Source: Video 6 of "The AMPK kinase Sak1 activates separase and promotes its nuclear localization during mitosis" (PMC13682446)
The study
The authors study how separase (Esp1), the protease that cleaves cohesin so that sister chromatids can separate, is controlled in Saccharomyces cerevisiae, including where it is in the cell during mitosis.

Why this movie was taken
It is an imaging control. Two strains were arrested in metaphase by Cdc20 depletion, mixed and placed in a concanavalin-coated chamber: a negative control with no fluorescent tag (MET3-CDC20) and a strain carrying Esp1-eGFP (separase, green) and Htb2-mCherry (nuclear marker, red). Cells with red nuclei are therefore the tagged strain. Panels, left to right: EGFP, mCherry, merge. The printed clock runs from 0 to 48 min over 17 frames, about 3 min apart. Scale bar 10 µm. The caption says the same cells were imaged in confocal and Airyscan2 modes, but the frames seen do not label the mode, and it is not stated whether cells were released from arrest during filming.

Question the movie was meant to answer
How does green signal in tagged cells compare with background in untagged cells, and where and when is it seen?

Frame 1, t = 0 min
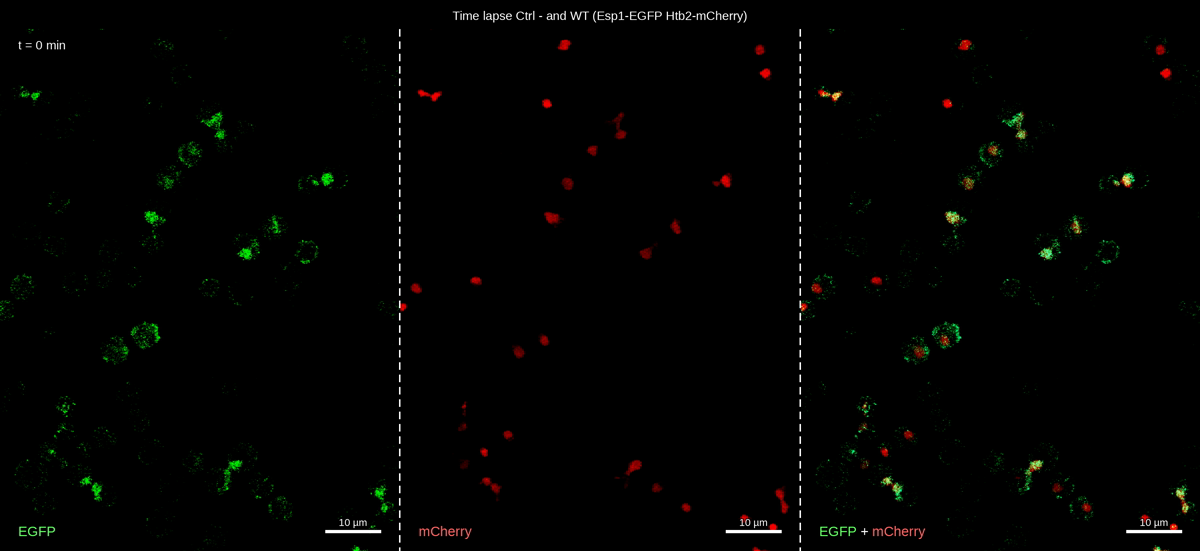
Separase (Esp1) is the protease that cuts cohesin's Scc1 subunit and lets sister chromatids part. From other work, securin (Pds1) binds and inhibits it and helps bring it into the nucleus, until APC/C-Cdc20 has securin destroyed at anaphase. Yeast divides without dissolving its nuclear envelope, so nuclear entry is itself a possible control point. Depleting Cdc20 should hold cells in metaphase with securin intact and cohesin uncut. The mixed untagged strain shows how much apparent Esp1-eGFP signal is only autofluorescence.

At the start, many cells with Htb2-marked chromatin concentrate Esp1-eGFP over the nucleus, well above the faint, speckled outlines of cells lacking Htb2 signal, which are probably the untagged controls. Several nuclei are stretched or two-lobed, as expected when a metaphase nucleus sits at the bud neck, though without cell outlines an early anaphase nucleus could look similar.

The population is not uniform. Some tagged cells show grainy signal mainly around the nucleus, and a few with strong Htb2 have almost no Esp1 signal. These may differ in cell-cycle stage, Esp1 level or focal plane. One cell without visible chromatin has a fairly clear rim, so peripheral signal is weaker evidence for Esp1 than nuclear enrichment.

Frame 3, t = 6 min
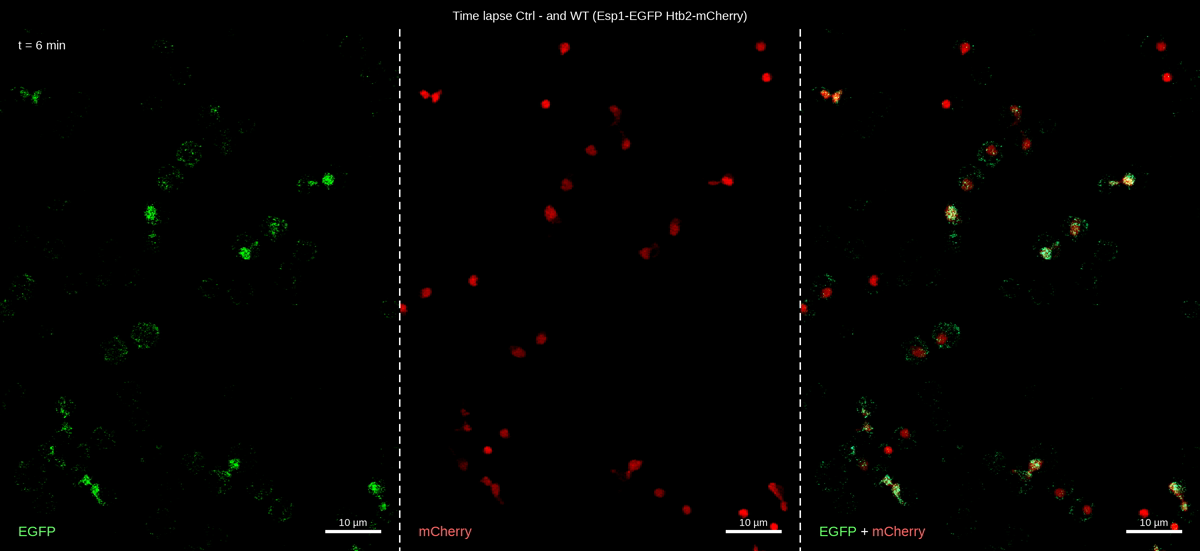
At least one tagged cell goes through anaphase here, so not every cell is held in metaphase; it was either released or escaped the arrest. In the uppermost bright cell, two joined Htb2 lobes about 3 µm apart at 0 min lie about 4.5 µm apart at 3 min and 6.5 µm at 6 min, as expected once cohesin is cut and the spindle elongates. Its nuclear Esp1 drops over the same interval but is not yet gone: at 6 min the upper half keeps about a fifth of the starting signal and the lower half about a tenth.

Bleaching alone is a poor explanation, because several neighbours with undivided chromatin keep most of their nuclear Esp1, and a focus shift is unlikely because both chromatin masses stay bright. Securin destruction probably removes Esp1's nuclear retention, but export, dispersal or degradation would look alike.

In other cells, Esp1 stretches with a still-connected Htb2 mass, which fits a nucleus shifting at the bud neck or just entering anaphase. In the lower-central cell the main chromatin mass trails a faint Htb2 thread, and Esp1 extends beyond that mass into the same region. The clear rim without Htb2 fades by 6 min, supporting its reading as background.

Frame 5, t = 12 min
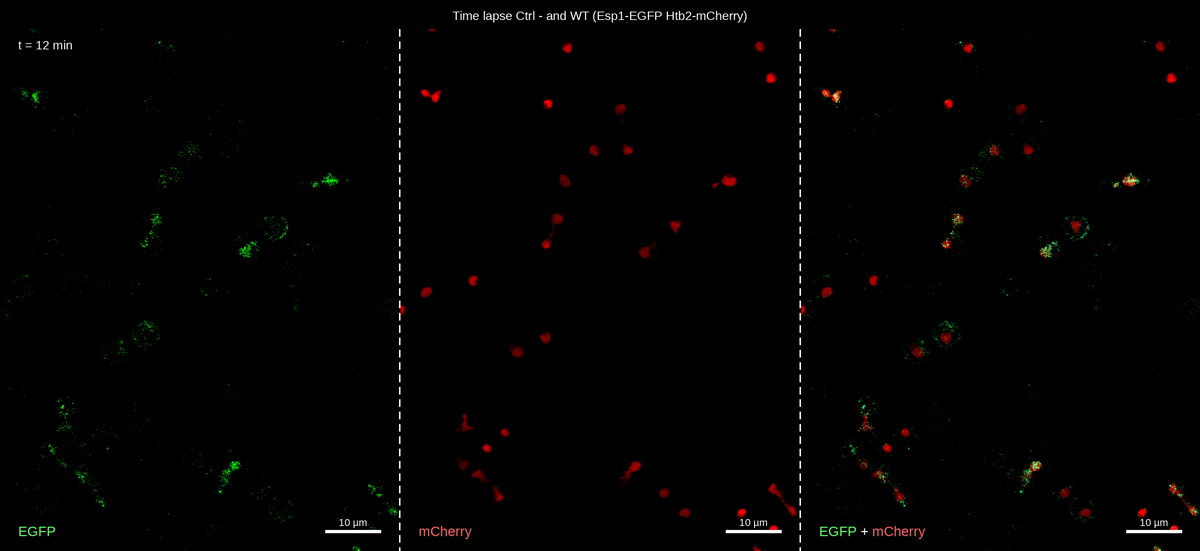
More tagged cells now enter anaphase, in different minutes, so the population is leaving metaphase out of step. The clearest is the cell below the first divider: its single Htb2 mass stretches by 9 min and forms two masses about 5 µm apart by 12 min. Its strong nuclear Esp1 first extends with the nucleus, then weakens but still marks both halves, so Esp1 loss trails the start of chromatin separation. That fits cohesin cleavage before Esp1 clears, although this movie does not report cleavage or securin.

Two more cells do the same. A lower-left nucleus parts to about 5.5 µm while its Esp1 thins, and the nucleus at the lower-right corner draws into two lobes about 5.5 µm apart on a thin bridge, with weakened Esp1 still on both. The first divider's masses, now about 7.5 µm apart, have been almost free of Esp1 since 9 min.

Undivided nuclei mostly keep Esp1 but dim somewhat, so bleaching may contribute. One is an exception: between 6 and 12 min a cell with compact chromatin loses nearly all its central Esp1, leaving a rim, while its Htb2 stays equally bright. A focus shift is therefore unlikely; Esp1 may have left the nucleus without visible division, or the sisters parted along the viewing axis.

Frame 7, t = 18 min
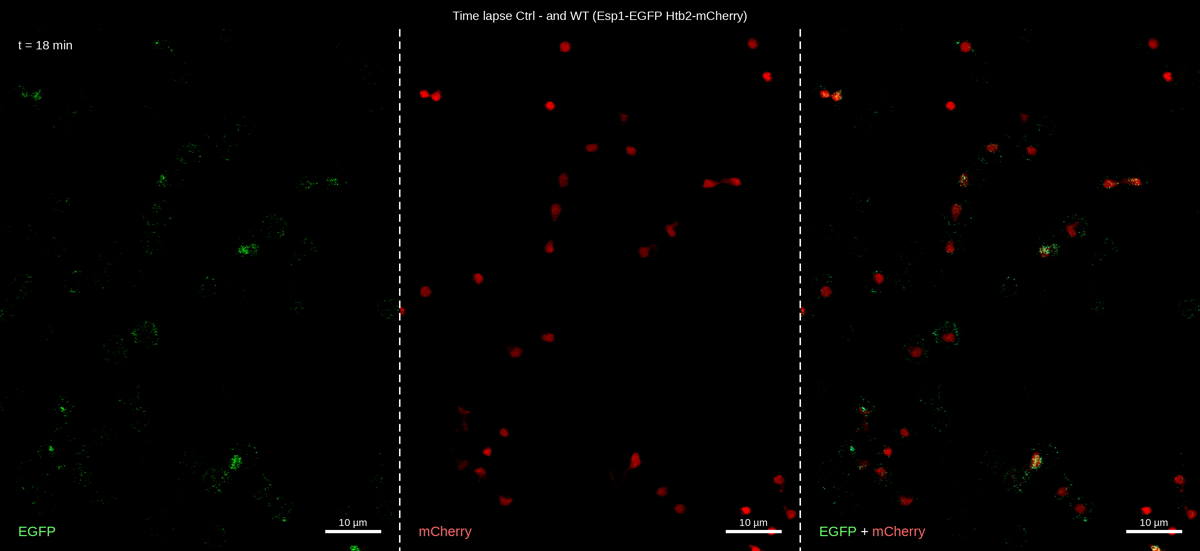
Separase now leaves the nuclei of several cells as their chromatin parts, which strengthens the link to anaphase. In the second divider, Esp1 in both halves falls to about a third between 12 and 15 min and is near background by 18 min, while the Htb2 masses go from about 5 to 7 µm apart. The lower-left and lower-right dividers also reach about 7 µm, and Esp1 in both is low by 18 min; each loses much of it by 15 min, while a thin Htb2 strand still joins the lobes. The bright cell to the second divider's upper right is a step behind: its large mass with a small side lobe becomes two similar lobes with Esp1 in both at 15 min, about 5 µm apart with much weaker Esp1 at 18 min. Securin loss probably links the two events, though this movie cannot distinguish export from degradation.

The undivided central nucleus keeps strong Esp1, so bleaching alone does not explain the losses. In the lower-central cell most chromatin has drawn into one compact, Esp1-rich body, but a fine Htb2 thread loops several micrometres away from it. In arrested yeast, such threads mark the nucleolus, left behind when the bulk of the genome crosses the bud neck (PMC13726689), so this is probably ribosomal DNA within one undivided nucleus.

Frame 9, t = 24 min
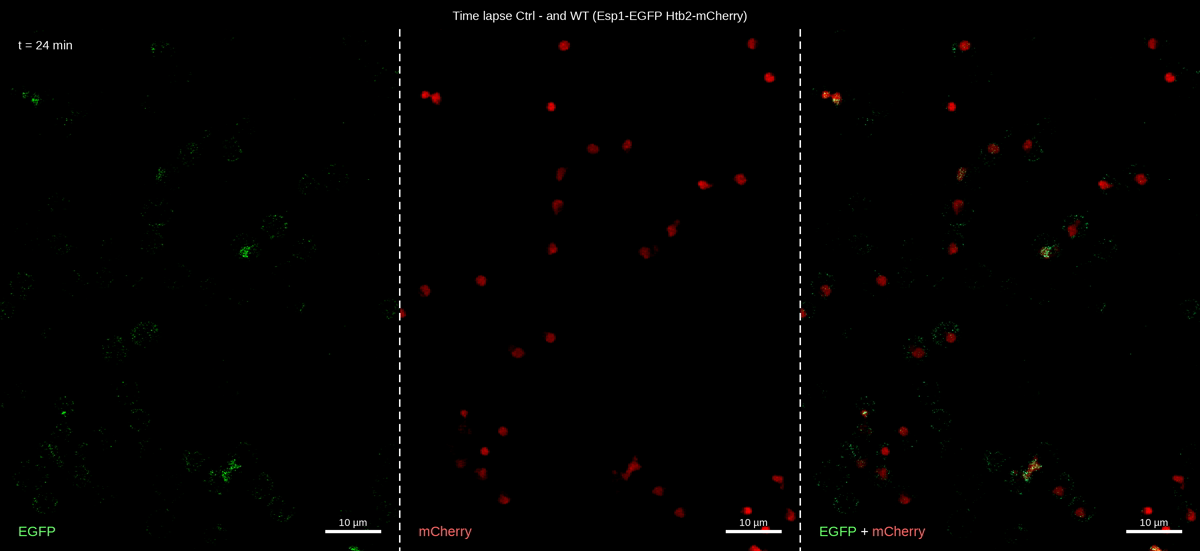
Separase finishes clearing from the third divider as its daughter nuclei move apart. Its chromatin lobes, about 5 µm apart at 18 min, separate to about 6 µm by 21 min and 7 µm by 24 min. The Esp1 remaining in both lobes at 18 min is already close to background at 21 min and does not return. This is the same order as in the earlier dividers, with Esp1 loss following chromatin separation by a few minutes.

The lower-central nucleus stretches again by 24 min: its Htb2 spreads from the compact body towards the side that held the thread, with Esp1 still strong along it. Chromatin in Cdc20-depleted cells is known to cross repeatedly between mother and bud while the nucleus spans the neck (PMC5365125), and this looks like the start of such a transit, though it could be anaphase. The closely two-lobed upper-left nucleus and the compact central one also keep Esp1, so they are probably still in metaphase.

In one lower-left cell, chromatin is now mostly a small bright mass at one end, leaving a faint patch about 3 µm away, and Esp1 is concentrated on the bright mass. That is more simply nuclear Esp1 in a shifting nucleus than a spindle-pole pool.

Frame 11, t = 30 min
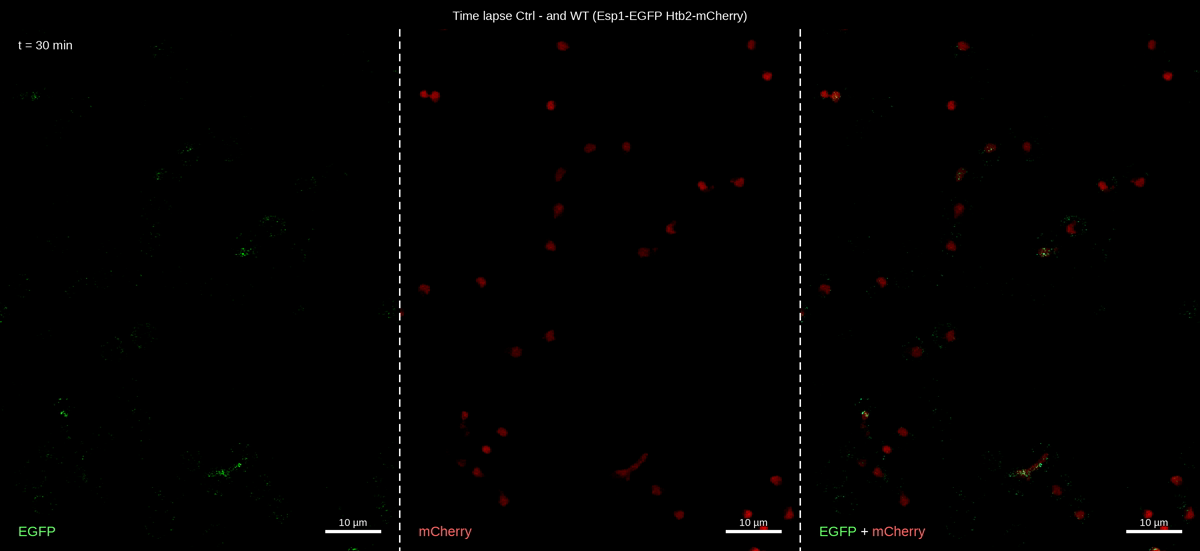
Separase stays with a nucleus whose chromatin shifts sideways and is then drawn out without dividing. By 27 min the bulk of the lower-central Htb2 has moved about 2 µm since 21 min, onto the side that held only the thread, with a short projection pointing back. This is better described as chromatin crossing the presumed bud neck than as a nucleus retracting. In arrested cells such transits come from opposed pulling by cytoplasmic microtubules in mother and bud (PMC5365125), and Esp1 travels with the chromatin. By 30 min the nucleus is longer and thinner, about 7-8 µm, its Htb2 still connected and Esp1 running along it. The new shape may be anaphase onset, but only lasting separation would show that.

In the lower-left cell, chromatin stretches between two ends by 27 min with Esp1 on both, then is concentrated at one end with Esp1 at 30 min, which fits similar pulling.

Esp1 drops in the upper-left nucleus at 27 min while its lobes stay close, but Htb2 dims at the same moment across the field, commonly by a third or more even in compact nuclei. A field-wide loss of focus or illumination therefore accounts for at least part of this step, and it is not evidence of Esp1 release.

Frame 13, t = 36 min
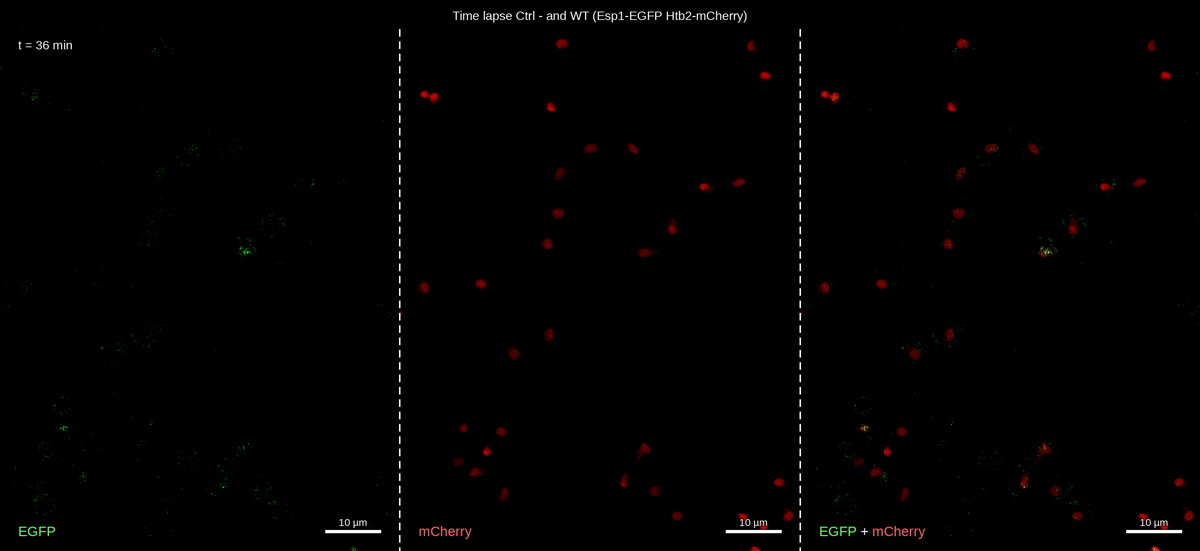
The lower-central cell now completes chromatin separation, so its thin nucleus at 30 min was indeed entering anaphase, soon after its chromatin had shifted sides. By 33 min its Htb2 has gathered into two lobes about 5.5 µm apart, joined by a thin strand. By 36 min the lobes are no longer visibly joined and lie about 7 µm apart. Its nuclear Esp1 falls to about half between 30 and 33 min, while the strand persists, and is lower still at 36 min, when scattered spots remain on both daughter nuclei. The undivided central nucleus does not dim over these steps, which argues against bleaching or focus as the main cause. Separase concentration therefore begins to fall during spindle elongation, before the chromatin masses visibly disconnect.

The lower-left nucleus behaves differently: its Htb2 passes from one end to the other, and by 36 min forms one compact mass about 2.5 µm from its position at 30 min, with Esp1 on it. This fits another pre-anaphase nucleus whose chromatin is pulled back and forth, although a lobe may have left focus. Esp1 going wherever the chromatin goes is what a nuclear pool would do.

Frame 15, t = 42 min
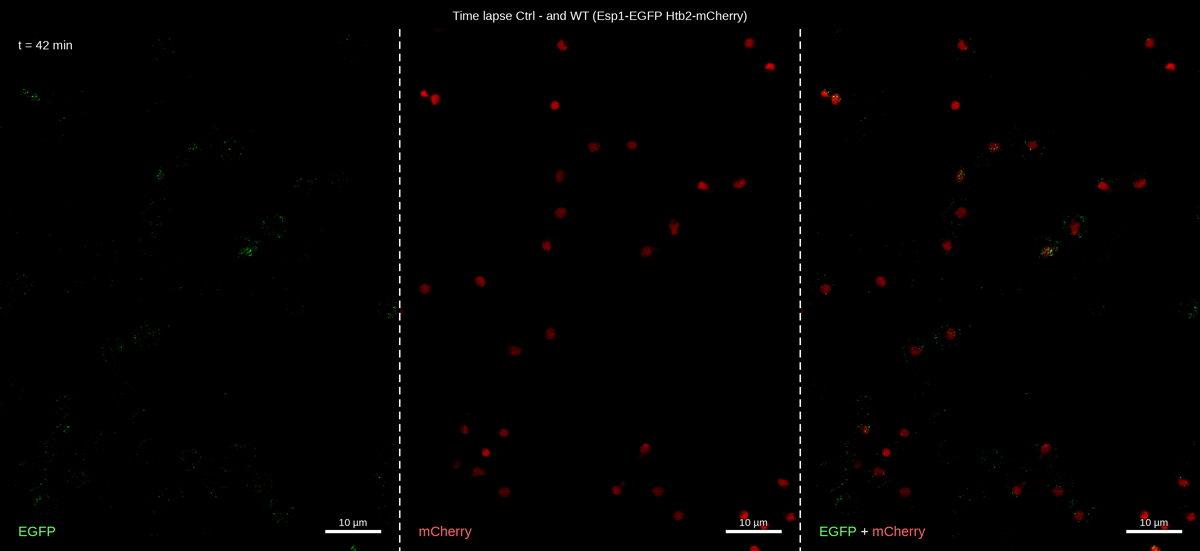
Separase falls to background in the lower-central cell while its spindle keeps elongating: the Htb2 masses move from about 7 µm apart to about 9 µm by 42 min, with most of the movement before 39 min. Their remaining Esp1 spots fade, last on the lower daughter, and Esp1 does not visibly return during this late anaphase.

The lower-left nucleus stretches again at 39 min, with Esp1 spread thinly along it, then looks compact at 42 min at the same end as before. This supports repeated pulling of chromatin before anaphase.

One undivided nucleus below the first divider regains Esp1 spots over both steps. I doubt this is fresh import: it held nuclear Esp1 earlier, and the two-lobed upper-left nucleus and several others brighten at the same time, as Htb2 has also partly recovered since the dip at 27 min. Restored focus is the simpler cause. The divided nuclei mostly stay low, so the recovery reveals which nuclei had kept their Esp1. The Esp1-rich central nucleus remains undivided, though its signal looks more scattered at 42 min.

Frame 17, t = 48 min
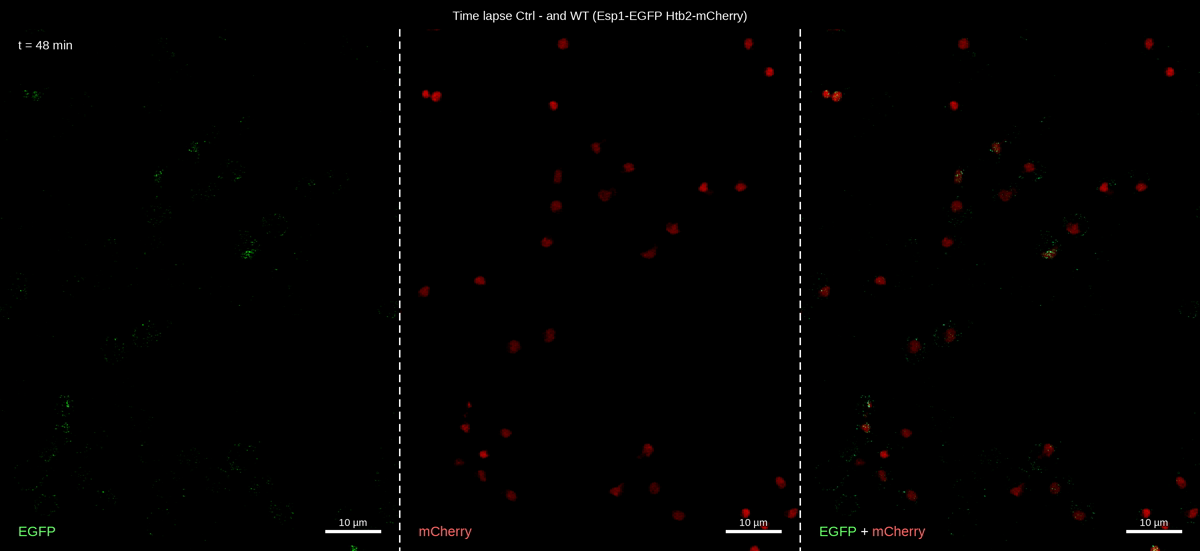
Separase still accompanies chromatin in the lower-left cell as the movie ends. Its Esp1 is gathered on a compact nucleus at 45 min. By 48 min it marks two Htb2 bodies about 4 µm apart, one much smaller. This could be the start of anaphase, but the same cell showed two bodies nearly as far apart at 0-6 min that later rejoined, so another passage of chromatin between the two ends is at least as likely.

Near the upper cells, the first divider's remaining daughter nucleus shifts by about 4 µm at 45 min and another, dimmer Htb2 mass appears about 7 µm from it. This is not a new anaphase, because the original nucleus stays whole. Its sister has been out of view since 30 min and last separated to a similar distance, so the divided pair may have rolled back into focus; a neighbouring cell moving in is also possible. Neither mass has clear nuclear Esp1.

The Esp1-rich central nucleus becomes tapered but keeps its signal, while cells that separated their chromatin stay near background. One nearby undivided nucleus gains spots by 48 min; re-import is possible, but the change is close to flicker.

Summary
Separase (Esp1) is concentrated in most undivided metaphase-like nuclei and leaves them as chromatin separates. From other work, securin inhibits Esp1 and promotes its nuclear localization (PMC5880407), until APC/C-Cdc20 has securin destroyed and Esp1 cuts cohesin. Yeast keeps its nuclear envelope throughout, so Esp1's nuclear level can be controlled separately.

At 0 min, many Htb2-marked nuclei, several stretched or two-lobed, are rich in Esp1. At least six then go through anaphase out of step: one over 0-9 min, three over 9-18 min, one over 15-24 min, and the lower-central cell over 30-42 min. The order repeats. Esp1 still marks both chromatin lobes at about 5 µm separation, though already weaker, and is low or near background once they are about 7 µm apart, some 3-6 min later. The lower-central cell clears more slowly: it loses about half its Esp1 between 30 and 33 min and the rest by 42 min, when its chromatin masses are about 9 µm apart. Undivided nuclei also dim, partly through bleaching and a field-wide drop at 27 min, but the central one keeps visible Esp1 through 48 min.

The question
Nuclear Esp1 in tagged metaphase-like cells clearly exceeds background. At 0 min such nuclei are mostly several times brighter than cells without Htb2, which show only faint speckled rims, one of them stronger. The few nuclei that retain Esp1 remain above that background at 48 min, though dimly. The signal overlaps undivided, stretched or newly two-lobed chromatin and drops around its separation.

The signal is less secure elsewhere. Some sharply focused Htb2-positive nuclei never show Esp1, and one undivided nucleus loses it over 6-12 min. Untagged cells are identified only by missing Htb2. The frames cannot compare confocal with Airyscan2. Release from arrest is not stated, but in a companion recording of cells with the same markers, released by restoring Cdc20, separating nuclei also lose Esp1 while undivided ones keep it.

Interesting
1. Esp1 clears after chromatin begins to part, but its fall starts while a thin strand still joins the lobes, clearest in the lower-central, lower-left and lower-right dividers. This could limit separase activity after cohesin cleavage. I am fairly confident of the order, but not of the mechanism. Imaging securin alongside photoconvertible Esp1, with nuclear export or degradation blocked, would separate export from destruction.

2. Before anaphase, chromatin in the lower-central and lower-left cells shifts from one side to the other, and Esp1 goes with it. The lower-central cell also trails an Htb2 thread, probably ribosomal DNA held back at the neck. Such transits are known in Cdc20-depleted cells, where opposed cytoplasmic microtubules pull the nucleus (PMC5365125). Confidence is moderate, because no bud-neck or nucleolar marker is present; adding both, with z-stacks and dynein deletion, would test it.

3. Some Htb2-positive cells, including the central-left pair at 0 min, have strong grainy signal around the nucleus. It exceeds that of every untagged cell checked, so part of it is probably cytoplasmic Esp1, perhaps awaiting import. Confidence is low to moderate, because autofluorescence varies between cells. An Htb2-mCherry strain without Esp1-eGFP, plus a cell-cycle marker, would distinguish these.

